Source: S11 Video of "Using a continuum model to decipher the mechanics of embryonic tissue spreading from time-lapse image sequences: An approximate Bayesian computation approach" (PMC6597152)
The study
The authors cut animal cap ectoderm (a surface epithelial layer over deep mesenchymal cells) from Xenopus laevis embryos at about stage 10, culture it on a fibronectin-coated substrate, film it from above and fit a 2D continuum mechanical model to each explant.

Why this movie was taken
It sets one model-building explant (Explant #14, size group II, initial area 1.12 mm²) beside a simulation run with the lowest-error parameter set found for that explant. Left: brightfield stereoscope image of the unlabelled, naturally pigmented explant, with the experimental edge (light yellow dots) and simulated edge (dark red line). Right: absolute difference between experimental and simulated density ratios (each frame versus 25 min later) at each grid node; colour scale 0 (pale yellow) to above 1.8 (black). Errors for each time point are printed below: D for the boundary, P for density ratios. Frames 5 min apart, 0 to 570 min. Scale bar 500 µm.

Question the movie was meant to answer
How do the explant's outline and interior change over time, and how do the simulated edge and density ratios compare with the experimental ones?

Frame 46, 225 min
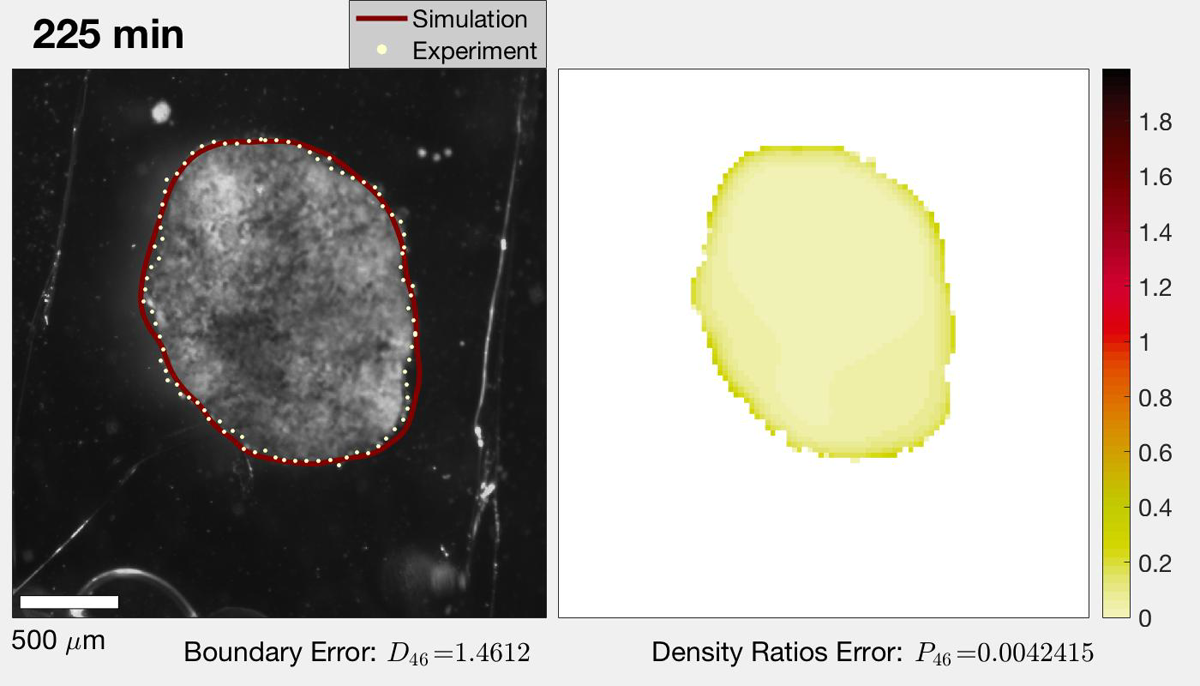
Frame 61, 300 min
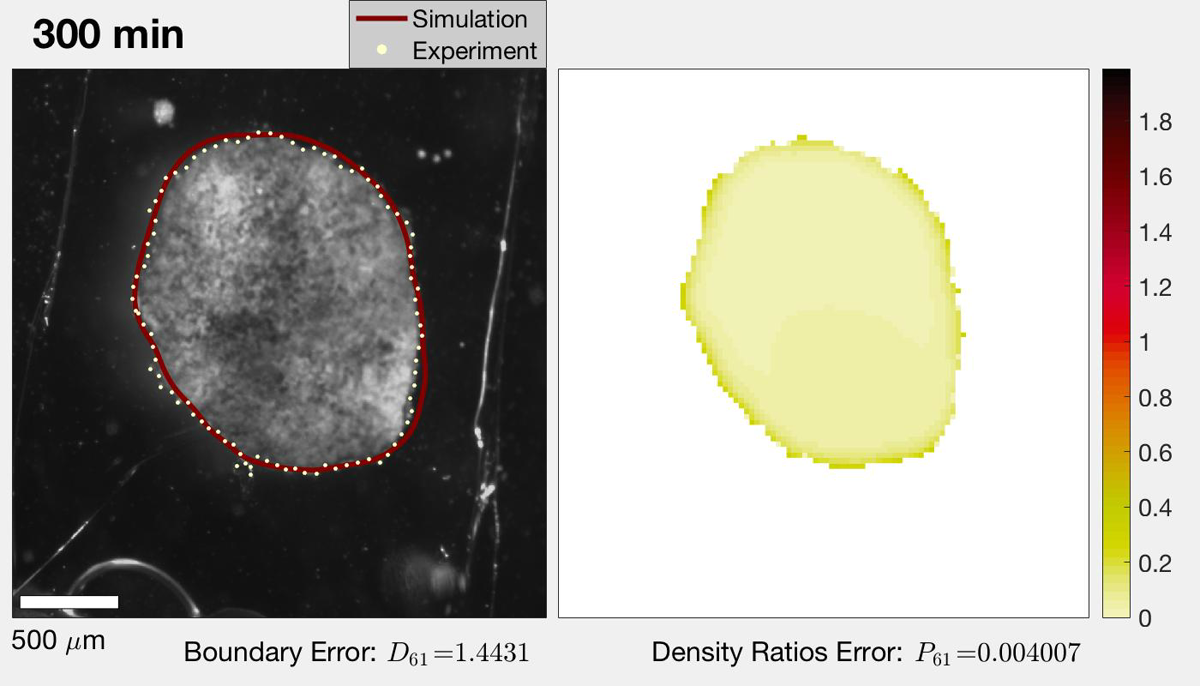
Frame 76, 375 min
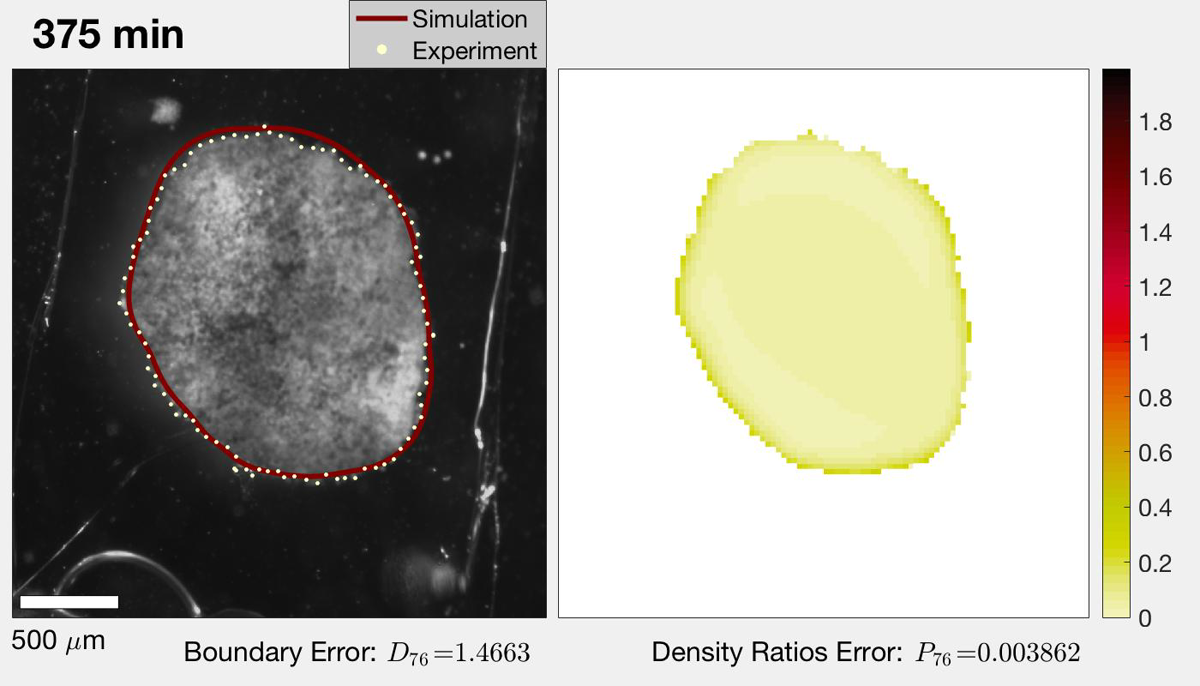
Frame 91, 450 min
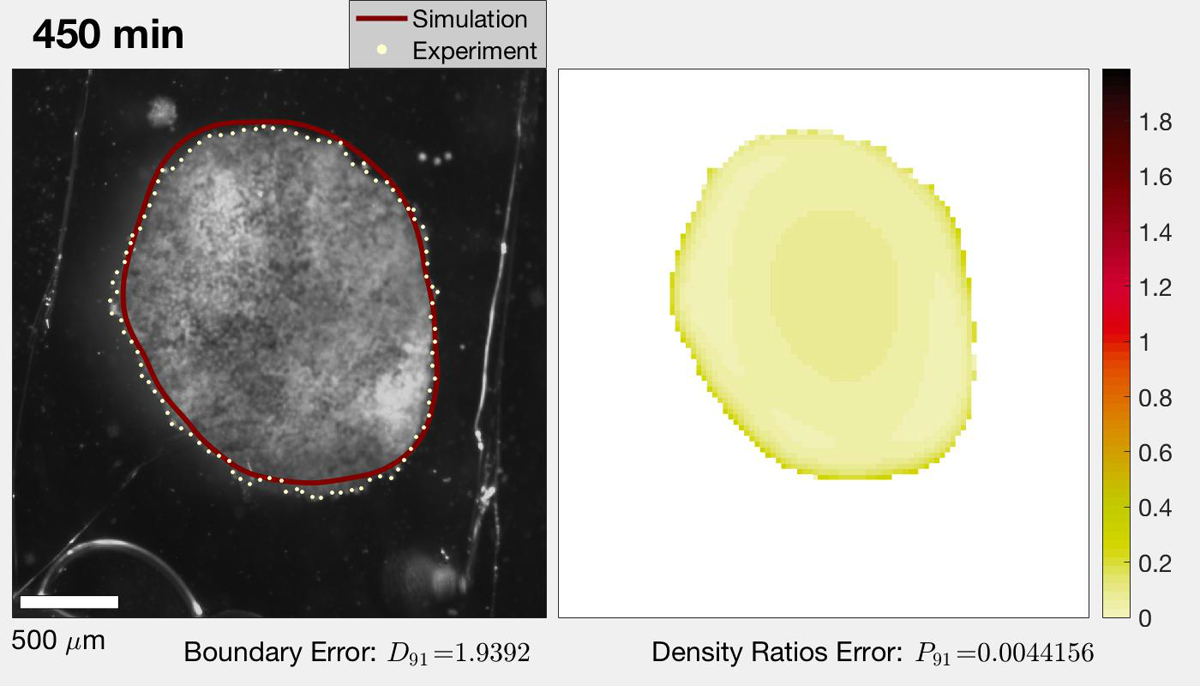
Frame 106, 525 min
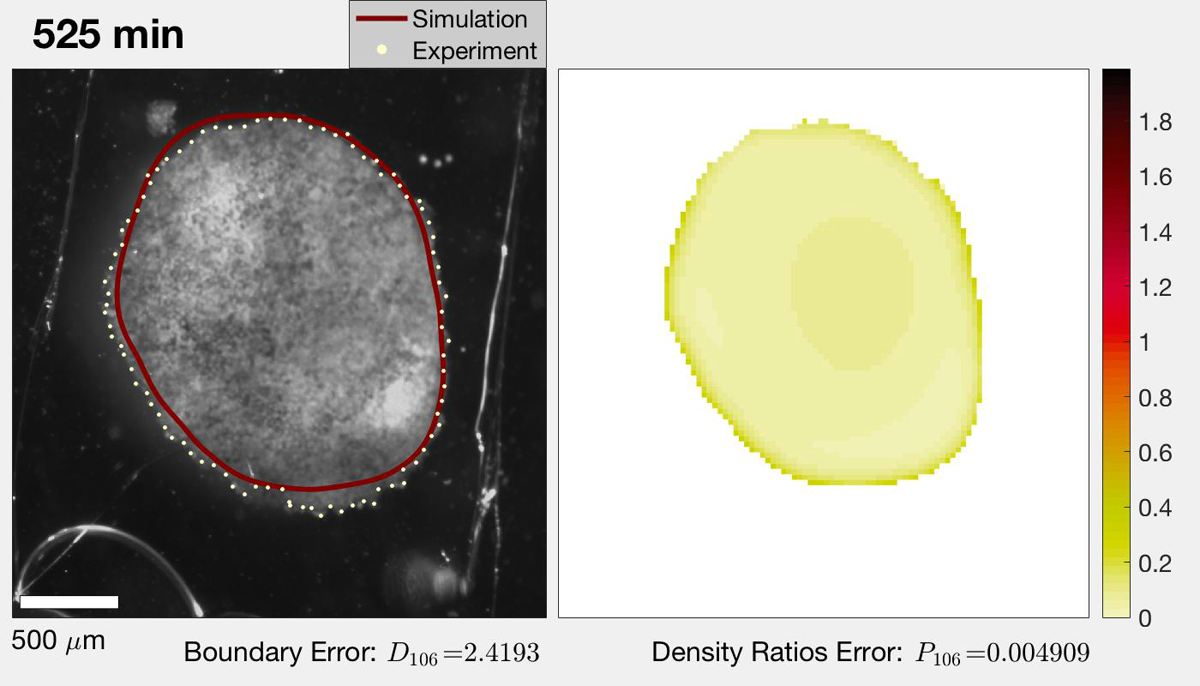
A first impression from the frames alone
A bright patch forms, then shrinks and condenses while the sheet around it expands. A broad pale area at the lower right becomes clearly brighter between about 175 and 300 min. It narrows to a compact, very bright spot by about 450-525 min, then gets smaller and duller by 570 min. From about 300 min it loses roughly half or more of its visible area (my estimate by eye), while the tissue around it spreads. A comparably pale patch at the upper left broadens with the sheet, as passive pigment would. The lower right patch therefore does not behave like passive pigment. It could be a small opening or thin spot in the pigmented epithelium that exposes pale deep cells and then closes. It could also be a local contraction, a mound of deep cells, or a smooth curved surface reflecting the lamp. The first reading would qualify the notes' statement that the sheet spreads without visible tearing. The notes do not mention this patch.

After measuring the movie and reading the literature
Bright patch shrinks while nearby tissue keeps stretching
In one spreading frog tissue explant a pale patch near the edge brightens and later shrinks, yet landmarks beside it keep spreading like the rest of the rim, so a shrinking contraction is unlikely and the cause, probably changing reflection of a side lamp or thinning pale tissue, is untested.

First, what could not be tested: the cause. Showing that the patch is a reflection, a mound of pale tissue or an opening needs a moved lamp, a height measurement or cell labels, and this movie has none. The tissue on the patch's outer side also carries too few landmarks (1-4) to track well.

What is seen, in one explant, is a corner that dims until about 135 min, brightens strongly from about 175 min and shrinks to a compact bright core by about 490-525 min. Lamp drift does not explain it. The size claim depends on the threshold: the patch loses 43-62% of its peak area relative to the tissue median, but at a fixed level of 170 the loss begins only near 480 min, and the quadrant total at 150 shows none.

The critical test was local strain. In 10 of 10 combinations of time window and radius, landmarks beside the patch spread, with area stretch 1.07-1.45, and the value falls within the range of other margin tissue. That speaks against net contraction of the surrounding tissue. Three results cut the other way. The patch stretches less than interior tissue in all 10 fits. Its minor axis is below 1 in 8 of 10, so narrowing in one direction is possible. A five-landmark fit gave only 1.04. The core itself loses its texture and cannot be tracked directly.

The reader's narrower point, that this is not pigment carried passively, is supported in this explant. At five of five matched thresholds less of the bright material stays bright to 570 min (21-47%) than in the upper-left patch (77-83%), with the caveat that motion inside the core is interpolated. The slip of the bright zone relative to tissue is not specific, because the upper-left patch slips too.

I favour changing reflection from a sloping pale rim under the side or grazing lamp described in Methods, at about 50%, with thinning of thick pale tissue next at about 30%. An opening that closes, about 10%, is not excluded but has no positive sign such as a sharp rim.

The full sequence recurs in 0 of 4 other explants; a right-side pale patch fades without condensing in 2 of 4. The source prints the patch in S3C Fig without comment. The nearest opened papers concern thinning in epiboly and re-epithelialisation of deep cells; neither describes such a patch. What is left is an unexplained brightness change in one explant, of low interest.

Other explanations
1. Thick or low-pigment pale tissue that thins as the sheet spreads, about 30%, untested (no height data). FOR: speck-free core; thinning is expected in epiboly. AGAINST: bright material is not retained, though thinning itself could dim it. Cannot be separated from the best explanation here.
2. Opening in the pigmented epithelium that exposes deep cells and closes, about 10%. FOR: pale, speck-free core; shrinking outline; minor axis below 1 in 8 of 10 fits. AGAINST: no sharp margin or pigment rim; area stretch above 1 and normal for the margin in 10 of 10 fits. Outer side nearly without landmarks, so a small opening is not excluded. Needs lineage or membrane labels: cannot be run.
3. Local contraction, about 5%. AGAINST: 0 of 10 fits have area stretch below 1. FOR: lag behind interior tissue and minor axis below 1; core itself not trackable.
4. Lamp drift or frame artefact, about 3%. AGAINST: constant references.
About 2% other.

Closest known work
Nearest: PMC6597152 (opened), the source. Same explant and the patch is printed; left over is only its description and measured time course.
PMC4865533 (opened in passages): Xenopus epiboly thins the deep layer by radial intercalation; deep cells do not invade the superficial layer. Same tissue, and thinning as in rival 1; no brightness patch.
PMC6994656 (opened in passages): exposed deep ectoderm cells become epithelial, with clusters by 5 h. Bears on rival 2; uses deep-cell aggregates, no hole in a sheet.
Searches, which cover titles and abstracts of open papers only, gave no matching report.

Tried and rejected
Lamp drift: rejected. Hard saturation: no pile-up, but compressed near 210. Slip of the bright zone as evidence for fixed lighting: dropped as specific evidence, because the upper-left control slips too. My first comparison used unequal thresholds for the two patches; repeated at matched ones. The first regional comparison mixed margin and interior: the patch (1.29) was second lowest of 8 and below its immediate inner neighbour (1.59); a check separates the two. Cross-movie masking by the red line failed, replaced by fixed boxes. Flow contours at the outer edge were distorted by overlay dots.

